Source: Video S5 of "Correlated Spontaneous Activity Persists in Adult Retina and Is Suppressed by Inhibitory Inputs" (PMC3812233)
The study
The authors use patch-clamp recording and calcium imaging in isolated wholemount retinas of wild-type C57BL/6J mice to ask what happens to the circuitry behind developmental retinal waves once the animal is mature, and what inhibitory inputs do to it.

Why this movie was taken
It belongs to a set testing how sodium channels, glutamate uptake and gap junctions contribute to activity in the ganglion cell layer. Here voltage-gated sodium channels are blocked with TTX (2 µM); in the text TTX is combined with SST, a mix of glycine, GABA-A and GABA-C receptor blockers (strychnine, SR-95531, TPMPA). Cells were bolus-loaded with the calcium indicator Oregon Green BAPTA-1 AM. Single panel, pseudocoloured ΔF/F relative to the initial frame, computed pixel by pixel; blue is presumably low and red high. Listed as 20× magnification. ΔF/F frames were computed at 12 per second; playback speed is not stated. No clock or scale bar is visible in the frames supplied. Identification rests on file number and caption; the frames supplied carry no label. Exact age is not given.

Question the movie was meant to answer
With sodium channels blocked, is there calcium activity across the retina, and if so, what are its spatial pattern, timing and speed?

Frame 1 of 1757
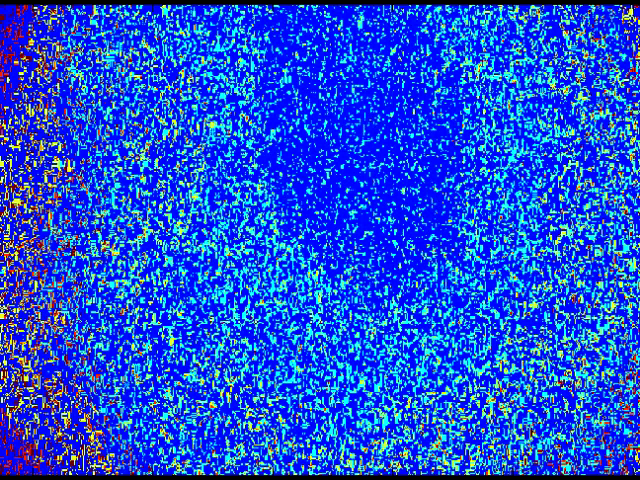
The ganglion cell layer of a mature mouse retina, holding ganglion cells and displaced amacrine cells, is at or near its calcium baseline here, with no cell-sized or wave-shaped rise. Oregon Green BAPTA-1 reports calcium entering these cells, largely through voltage-gated calcium channels when they depolarise. Neighbouring pixels scatter independently, as noise does. The scatter is tighter in a central patch and wilder toward the margins, probably because dye loading or illumination is weaker there and dividing by a dim baseline inflates noise; the patch should not be read as a silent group of cells. A single frame taken near its own reference cannot establish that the tissue is quiescent.

In developing retina, waves are driven first by acetylcholine from starburst amacrine cells, then by glutamate from bipolar cells, before they disappear around eye opening. The study asks whether that circuitry persists, held down by glycine and GABA, which SST would block. TTX removes sodium spikes, including those of ganglion cells and spiking amacrine cells. Bipolar cells can still release glutamate with graded, calcium-dependent potentials, so the test is whether non-spiking transmission, perhaps aided by glutamate spillover or gap junctions, can recruit neighbouring cells, and how fast and how far.

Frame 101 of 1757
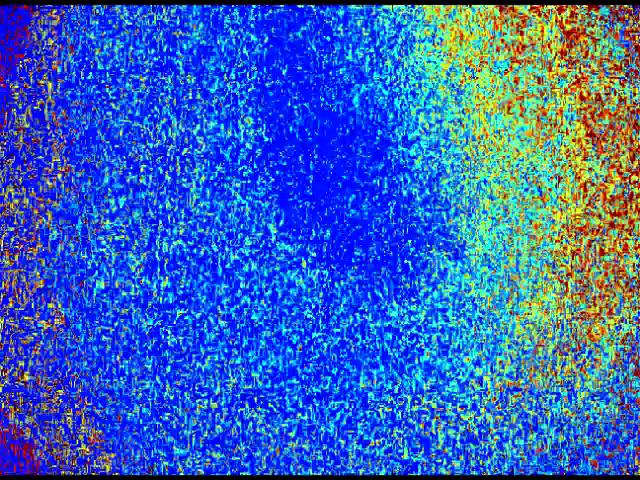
The ganglion cell layer is active with sodium spikes blocked: two separate calcium rises recruit broad, continuous areas of it. The first is a small travelling rise, about a quarter as large as the second. It appears along one side around frames 16–25, moves into the adjoining lower corner by about frame 34, spreads a little along the lower margin, and has largely faded by frame 68. A second, stronger rise then starts at the upper end of the same side around frames 91–94. By frame 101 it extends down that side and grades toward the centre, which suggests a wave entering from beyond the field. The strongest apparent values lie where a dim baseline may exaggerate ΔF/F, but these coherent, moving rises are not noise.

Sodium spikes are therefore not required, assuming the TTX block is complete. Bipolar cells probably release glutamate through graded depolarisation, opening calcium channels in the cells below; starburst cells or gap junctions could contribute. The first rise dies out after recruiting only one corner, so recruitment can fail, unless most of that event ran outside the field. The second rise is still weak in that corner, either because its front has only just begun to reach it or because tissue that fired a few seconds ago is refractory.

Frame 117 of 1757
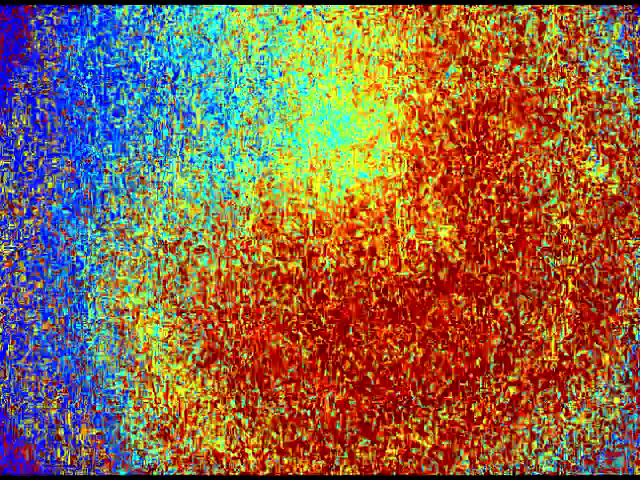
The second rise is now clearly a propagating wave: the ganglion cell layer is recruited in sequence, starting from the side that was already active, which argues against a simultaneous drive to all cells. The front crosses roughly half the field in 16 frames, about 1.3 s if each frame is one ΔF/F sample. Without a scale bar, that gives no absolute speed.

The front is fairly straight by about frame 103, then bends as one half of the field advances ahead and the upper central patch lags. That patch may really be recruited later, or its brighter baseline may shrink ΔF/F. It is rising by frame 117, so it is not excluded from the wave.

Calcium stays high over most of the area behind the front, so cells stay depolarised or clear calcium slowly. Probably each active region depolarises its neighbours through graded glutamate release, spillover or gap junctions, renewing the signal without sodium spikes. Most of the corner that fired first now rises almost as strongly as its neighbours, about 7 s after its own small rise; only its dim outermost edge stays weaker. Any refractoriness left by that small event has therefore largely gone by then, although a full-sized event might leave more.

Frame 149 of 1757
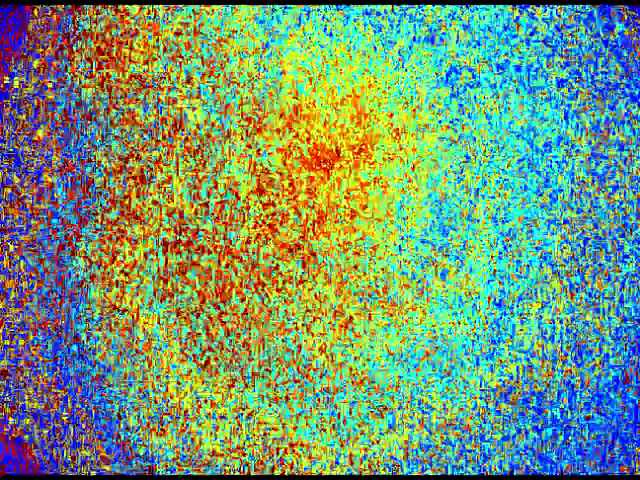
The wave completes its crossing, and the ganglion cell layer then recovers in roughly the order it was recruited. By about frames 128–133 the far side has risen, although its outermost strip responds weakly, while the entry side is already falling. By frame 149 the entry side is near baseline and the far side is still partly raised. Each area therefore seems to run its own transient of a few seconds, assuming 12 frames per second, rather than the whole sheet switching off together.

If SST is present, GABA and glycine receptors cannot be what ends the activity; glutamate uptake, vesicle depletion and calcium-activated potassium currents are likelier, with calcium extrusion setting part of the decay.

The upper central patch is strongest around frames 133–138, after tissue below it, and fades late. A bright baseline could shrink its rise but not by itself delay it, so later recruitment now looks likelier, though heavy dye loading could slow its calcium kinetics.

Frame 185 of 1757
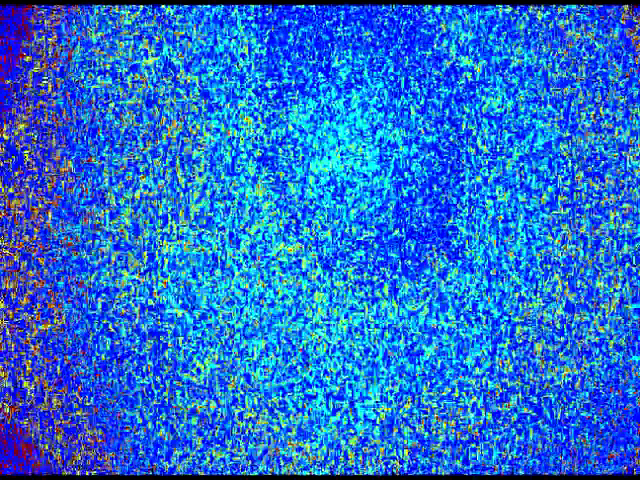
The ganglion cell layer finishes recovering from the wave, and no new rise enters the field. Calcium on the far side falls steeply from frame 149 to about 161, roughly a second at 12 samples per second, then drifts down more slowly to near baseline by frame 185. The steep phase probably marks the end of depolarisation and calcium entry, and the slow tail the pumping out and release of buffered calcium, including calcium held by the indicator itself.

The upper central patch remains slightly raised after most of the far side has fallen, so late recruitment alone no longer explains its slow fading. Slower clearance, perhaps from heavier dye loading, or longer local drive fits better. Tissue beside it, toward the entry side, looks lowest, but it belongs to the same low-noise zone and is still slightly above its level before the wave. It has simply recovered earlier, so there is no sign here of an after-hyperpolarisation.

The whole sheet resets rather than staying depolarised, so the sodium-spike-independent activity is episodic and self-limiting.

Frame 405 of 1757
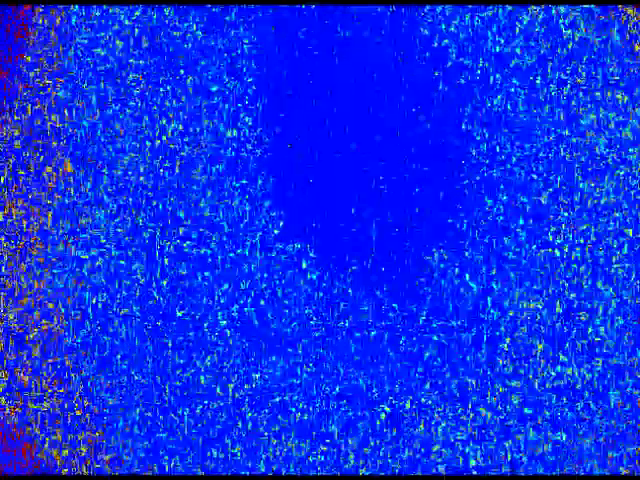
The ganglion cell layer stays between events for about 18 s, assuming 12 samples per second: no front enters the field. The only regional change is a faint rise at the upper margin near the entry side around frames 352–385, about a twentieth the size of the wave. It stays there, so it may be the edge of activity outside the field or a local event that failed to recruit neighbours; being so faint, it is less certain than the earlier rises. This silence, far longer than the wave itself, suggests a slow recovery, perhaps vesicle refilling or decay of a potassium conductance, or simply a wait for the next initiation; one interval cannot separate these.

The upper central patch loses its residual calcium by frame 222, as expected of slow clearance rather than sustained drive. The sheet then drifts lower through frame 405, with the patch lowest and most uniform. Calcium could be settling below its level in the reference frame, but dye bleaching is at least as likely. Most of the patch now sits at the floor of the scale, which explains its uniformity and would hide small changes there.

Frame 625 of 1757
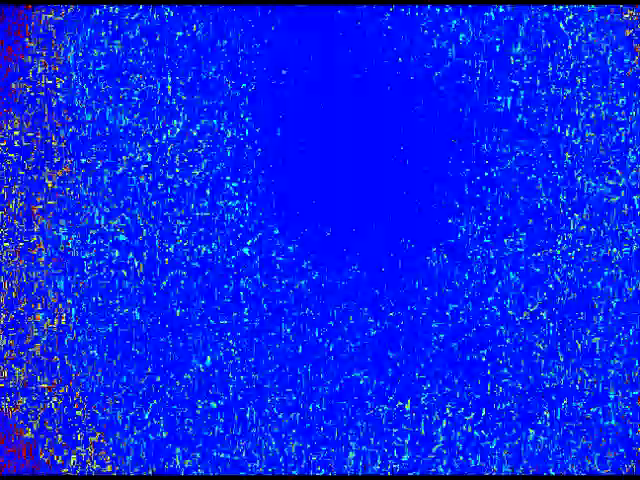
The ganglion cell layer stays quiet for another 18 s or so, taking the silence since the wave to about 37 s at 12 samples per second. No front enters. A very faint rise near the upper entry-side margin around frame 430 coincides with small shifts across the rest of the field, so it cannot be read as a separate event.

This length weakens vesicle refilling as the sole limit: in goldfish bipolar terminals, the releasable pool recovers with a time constant of roughly 8 s. A slower recovery, such as a long-lasting potassium conductance, or rare initiation is more likely. Early in the movie, the corner that fired first was recruited again at nearly full strength about 7 s later, so a small event leaves no such long block. The wave that followed was stronger and recruited nearly the whole sheet. Event size may therefore set the pause, though chance initiation outside the field fits equally well.

The signal keeps sinking slightly and smoothly nearly everywhere, which favours dye bleaching over a change in the cells' calcium.

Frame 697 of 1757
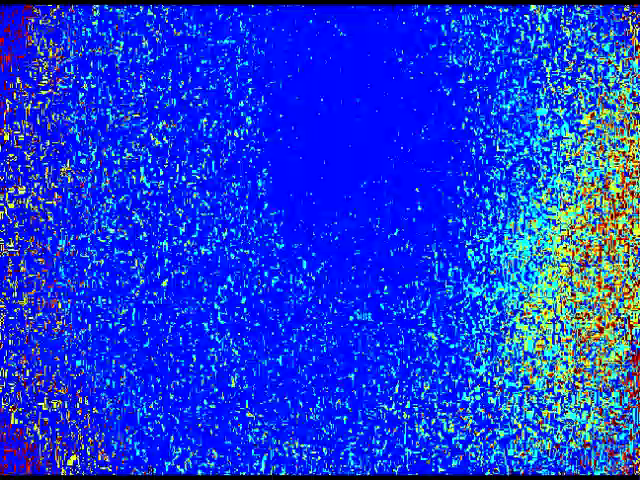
The ganglion cell layer fires again: a third calcium rise appears along one side, still without sodium spikes. That side is near baseline at frame 685, yet by frame 697, one second later at 12 samples per second, the activity reaches roughly the outer quarter to third of the field. Calcium is highest near the middle of that edge and grades inward along a rounded boundary, while the upper central patch and the opposite half remain low. This shape suggests a wave spreading from a site at or beyond the edge, though its advance is not yet resolved.

The large rise shows that the indicator still reports calcium and the network remains excitable, so the long pause was not dye failure or rundown. Onset follows the previous wave's by about 50 s, ample for local recovery; whether recovery or chance initiation sets that timing remains open. Probably local graded glutamate release has again crossed the threshold for recruiting neighbours.

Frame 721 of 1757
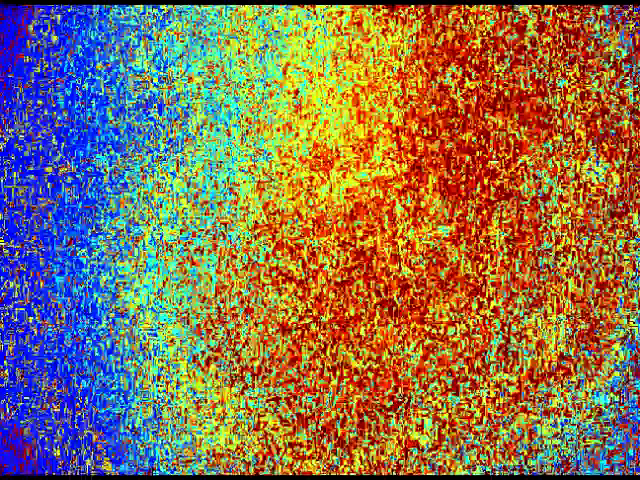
The third rise proves to be a second wave that crosses much of the ganglion cell layer without sodium spikes. In 24 frames, about 2 s at 12 samples per second, its front advances over roughly half the field, a pace similar to the earlier crossing. Calcium is as high mid-field as near the entry side, so the signal seems renewed by each newly recruited region; passive spread of glutamate from one source should weaken with distance.

The pace is uneven. The lower half leads to about frame 709 and then slows, while the upper half, including the central patch, lags and then catches up, straightening the front. Because the same patch lagged before, local excitability or coupling may differ there, but the delay extends beyond it, so the wave's oblique approach could also explain it.

A lower corner on the entry side starts falling while the front still advances, suggesting that recovery again begins locally. Feedback between graded glutamate release and neighbouring bipolar cells probably carries the wave; gap junctions remain possible.

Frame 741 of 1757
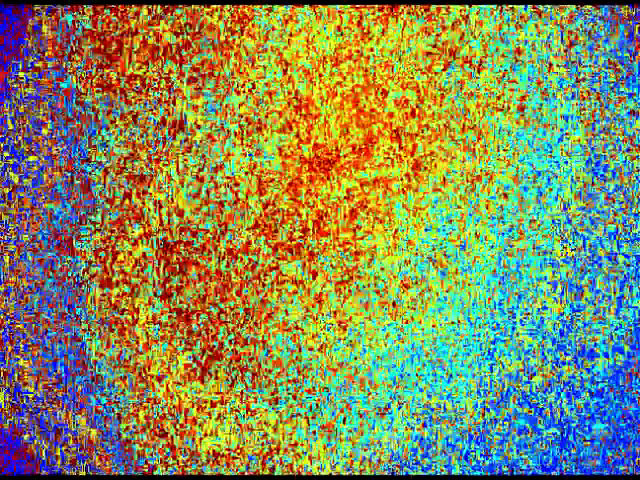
The wave reaches the far side while the ganglion cell layer behind it recovers, again in roughly the order of recruitment. Much of the remaining far half begins rising by frame 724, and calcium there builds to its highest around frames 738–741. The outermost strip rises later and patchily; weak dye there could hide its true response.

Recovery starts in the lower entry corner and sweeps obliquely inward, leaving much of the entry side well below its peak by frame 741, about 1.7 s at 12 samples per second. The lower half, which led early in the wave, also falls first. This suggests that each area starts its own clock when recruited, with activity lasting about 3 s near the entry edge, as vesicles deplete or potassium currents build.

The upper central patch peaks around frames 731–734 and stays raised while tissue nearer the entry side falls. Its late, prolonged response now recurs in two waves, so it probably reflects a local property, either slower calcium handling by cells or dye, or longer drive.

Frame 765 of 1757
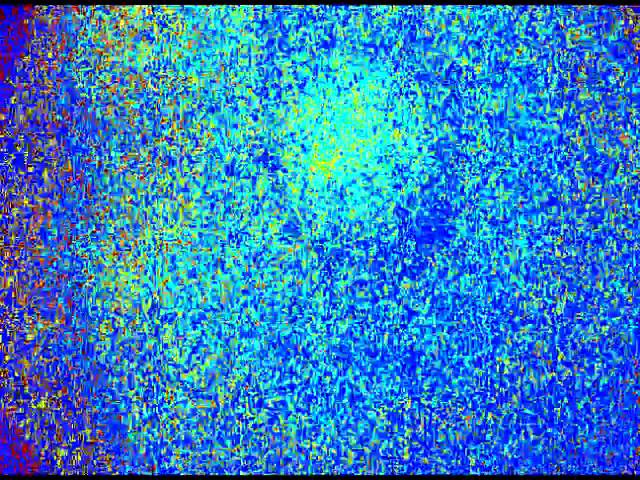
The ganglion cell layer ends its second full wave as it ended the first, each area shutting off in turn toward the far side. The lower entry corner is already low at frame 741; the far side stays high until about 745, then loses half its rise by about 761 and two thirds by 765, a fall of under 2 s at 12 samples per second. Recovery trails recruitment across the sheet, so a clock started locally by depolarisation probably ends each response. The similar fall after the first wave suggests the same shut-off process.

The upper central patch also declines, but more gradually, and stands out as a rounded island by frame 765. It roughly matches the low-noise, probably bright, region seen at the start, which favours indicator buffering over prolonged drive. Just beside it, toward the entry side, a small area again looks lowest. It lies in the same low-noise zone but was recruited and recovered earlier, and it is still well above its level before the wave. The contrast therefore comes from recovery order, with no need for an after-hyperpolarisation.

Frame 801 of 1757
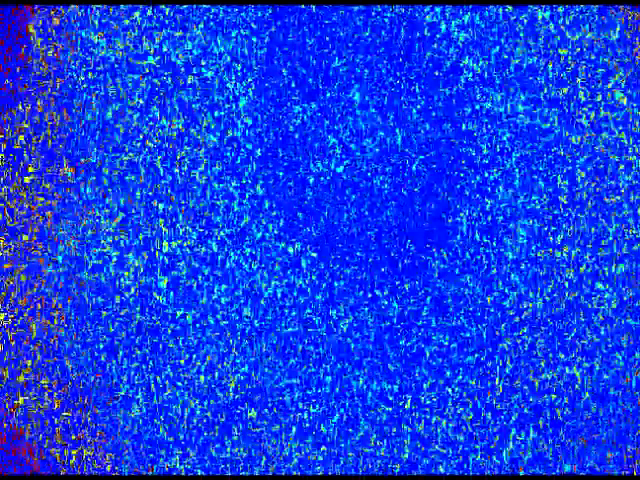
The ganglion cell layer completes its reset after the second full wave, and no new front enters during these 3 s (at 12 samples per second). The far side loses most of its remaining rise by about frame 783. The upper central patch dims in place and merges with its surroundings by about frame 795, some 5 s after its peak. This smooth decline, with no spread into neighbouring tissue, fits cells pumping out calcium and buffers or indicator releasing it, rather than continued glutamate drive. The patch also cleared within about 7 s of its peak after the first wave, so its slow recovery is repeatable.

The low area beside the patch does not dip and rebound; it settles toward its earlier level and by frame 801 belongs to a broader low central zone that includes the patch. Nothing here shows an after-hyperpolarisation. The zone stands out because noise is lower over brighter tissue and dye bleaching lowers the baseline toward the scale's floor. Low calcium alone cannot show whether the network is already excitable again.

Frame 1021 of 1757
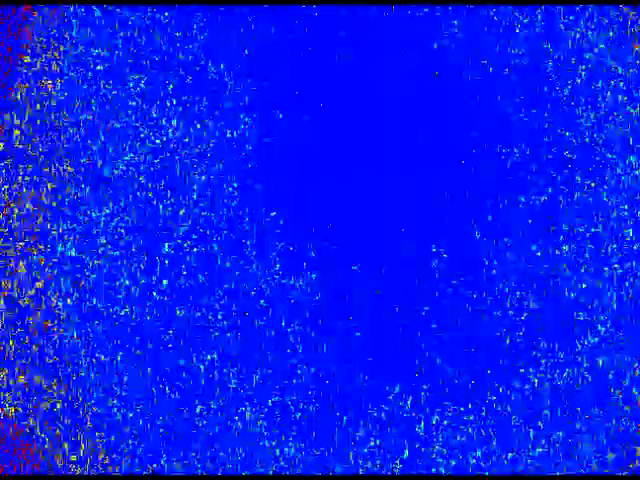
The ganglion cell layer is silent again: over about 18 s at 12 samples per second, no front enters and no region rises as a group, though an event shorter than about 3 s could be missed. It has now been about 28 s since the second full wave began. The previous full wave was followed by an even longer silence, so a long pause after near-complete recruitment has occurred twice. That fits a slow, network-wide recovery, but two pauses cannot exclude rare initiation.

The signal falls fastest over the first 6 s or so, probably the last calcium clearance after the wave, then sinks slowly as the dye bleaches. The low central zone grows, but as a gradual loss of above-floor pixels without a moving edge, so it is not spreading inhibition. Because values there probably sit at the scale's floor, they cannot reveal whether cells are hyperpolarised or merely at rest.

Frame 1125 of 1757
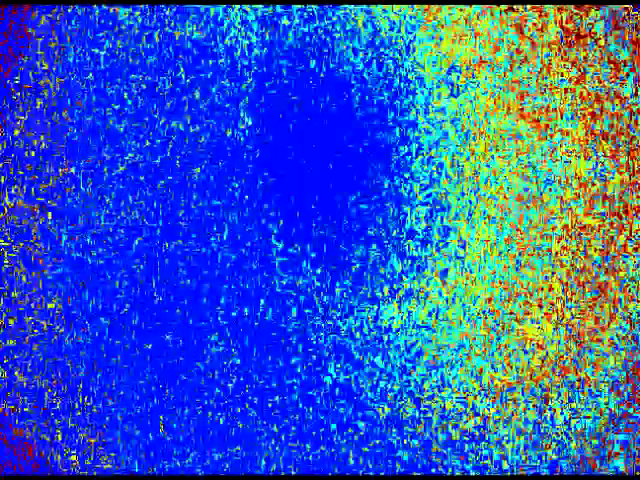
The ganglion cell layer starts a fourth calcium rise, again with sodium spikes blocked. Its cells show no clear regional build-up through frame 1108. The rise appears at the upper corner of the entry side around frames 1111–1114, spreads along the upper margin and down that side, and by frame 1125, about a second later at 12 samples per second, occupies roughly the outer third of the field. It grades inward from that edge, suggesting another wave entering from outside at a pace compatible with the earlier crossings. So abrupt an onset fits regenerative recruitment, probably by graded glutamate release.

The wave enters from the upper corner, whereas the last one began midway to low on the same side, so the waves do not all enter at one point. This rise begins about 35 s after the last began, against about 50 s before. The pause is therefore not fixed: 35 s allows enough recovery for firing here, and chance initiation probably adds the rest.

Part of the low central zone has now risen, so those cells were excitable, not silenced. The remaining low island has weak rises above and below it; the front may be bending around less excitable tissue, or the scale's floor may hide a small early rise there.

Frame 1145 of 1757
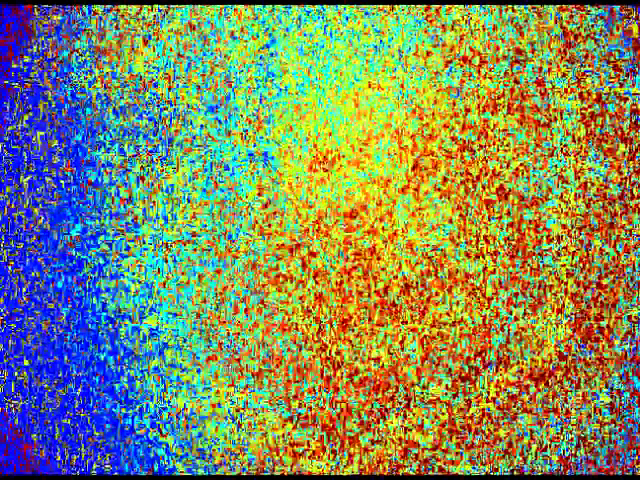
The fourth rise is now a propagating wave: with sodium spikes blocked, the ganglion cell layer is recruited region by region across nearly half the field in 20 frames, about 1.7 s at 12 samples per second. That pace resembles the two earlier crossings. Calcium in newly recruited tissue climbs as high as near the entry side instead of weakening, so each region probably regenerates the signal through its own graded glutamate release.

The upper margin leads throughout, as expected of a wave that entered from the upper corner. The low central island holds back until about frame 1132, while tissue both above and below it is ahead, then rises within a fraction of a second and is strongly raised by frame 1145. Those cells were therefore excitable. Because the front is ahead on both sides, an oblique approach no longer explains the lag; slightly later local recruitment fits, and the scale's floor probably hides part of the early rise.

In developing retina, refractory areas limit waves (PMC4256014). Here none blocks this one, so recovery looks functionally sufficient by 35 s. The entry side remains raised, with no clear recovery yet.

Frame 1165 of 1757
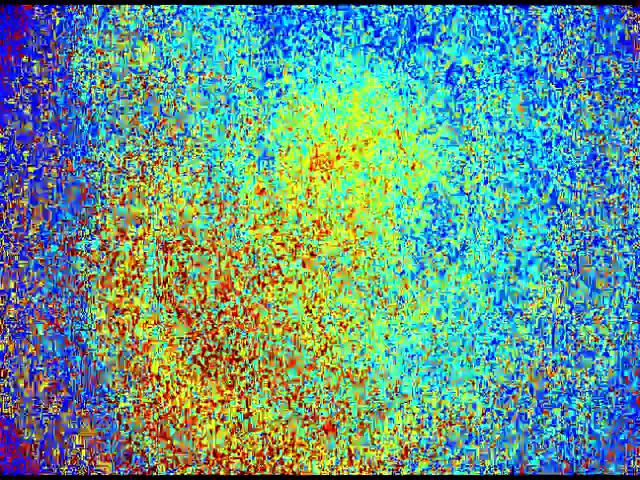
The fourth wave fills most of the ganglion cell layer's far half while the tissue behind it shuts off, so a third near-complete wave has now run without sodium spikes. The lower far half rises strongly by frame 1152, peaks near 1159 and is still high at 1165. The upper far side responds more weakly, at about two thirds of its rise in the two earlier waves, while the lower far half keeps most of its strength; the outermost strip rises only patchily. The entry side falls steadily from about frame 1148 and is down to a third of its peak by 1165. Cells there were active for about 3 s at 12 samples per second, much as before. A 35 s pause therefore seems to restore response duration as well as excitability, although the weak upper far side may not have recovered fully.

Recovery follows recruitment closely. The upper margin, which led this wave, also falls first, and the later-recruited lower half falls last. That is what a clock started by each region's own recruitment predicts, whether it runs through glutamate release, its uptake or potassium currents.

The upper central patch again outlasts tissue beside it, the third such lag, as expected of a fixed local property such as slow calcium clearance or heavy dye buffering.

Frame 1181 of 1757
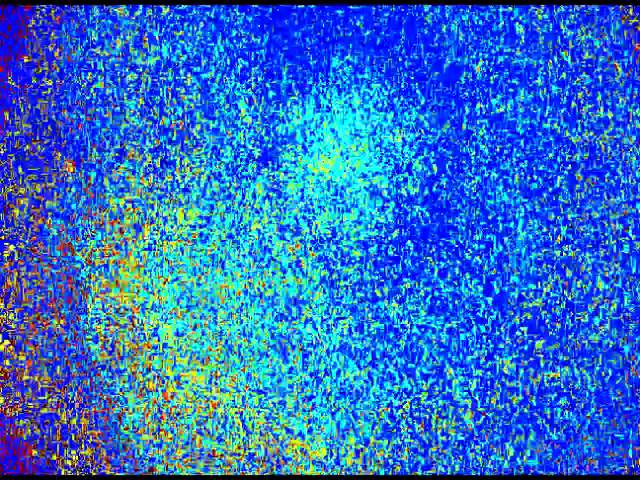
The ganglion cell layer shuts off the far end of its third full wave. The lower far half is still strongly raised at frame 1168. It then falls to about half of its peak by 1181, roughly a second at 12 samples per second, probably as calcium entry stops, with slower clearance still to come.

Far-side cells were active for about 3 s, measured between half-rise and half-fall, nearly the same as on the entry side. The sites differ in when they fire by more than 2 s, but hardly in how long. That fits a clock that each region starts when recruited and argues against activity being cut short because neighbours behind have already shut off.

The upper central patch falls too, to about a third of its peak by 1181, and lingers as an island without spreading, consistent with slow clearance. Tissue beside it toward the entry side looks lowest for a third time, again because it was recruited and recovered earlier.

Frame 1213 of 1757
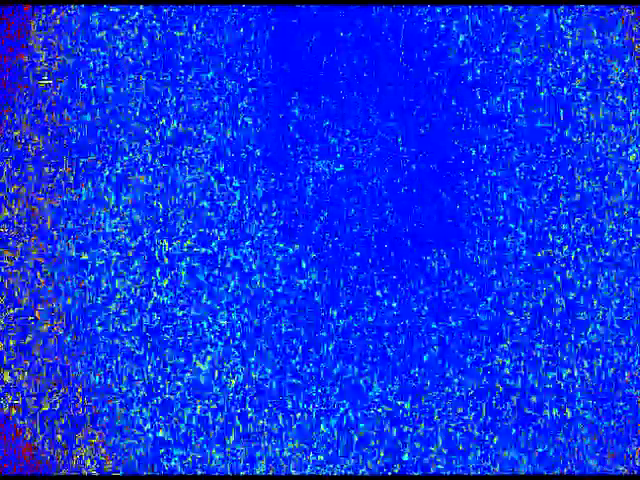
The ganglion cell layer completes its reset after the third full wave, and no new front enters during these 2.7 s (at 12 samples per second). The lower far half loses most of its remaining rise by about frame 1197, then fades slowly without its edge advancing, as expected when calcium entry has stopped and pumps and buffers set the pace.

The upper central patch dims in parallel and is nearly gone by frame 1202. Because the far side's tail lasts at least as long, slow clearance now looks less peculiar to that patch than I suggested; its earlier recruitment and low noise may help it stand out. It also merges sooner than after previous waves, but a bleached baseline nearer the scale's floor could hide its tail, so faster pumping need not follow.

The low central zone returns where cells have just joined a wave, so it reflects resting calcium, bleaching or clipping, and does not mark a region excluded from activity.

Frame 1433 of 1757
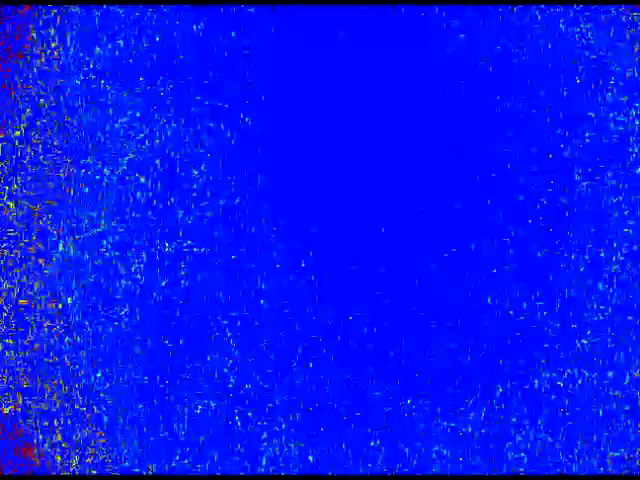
The ganglion cell layer falls silent for a third time: over about 18 s at 12 samples per second, no front enters and no region rises as a group, though an event shorter than about 3 s could be missed. About 26 s have now passed since the last wave began, still short of the 35 and 50 s between earlier full-wave onsets. All three near-complete waves were thus followed by long rests, which favours a slow recovery setting a minimum interval, with chance initiation adding variable delay. If SST is present, GABA-A, GABA-C and glycine receptors cannot be imposing this rest; a slow potassium conductance or slow recovery of bipolar cell release is more plausible.

The residual signal drops most by about frame 1286, probably as the last wave calcium clears, then sinks slowly as the dye bleaches. The low central zone widens without an advancing edge, and small subthreshold depolarisations there could now go unseen at the scale's floor.

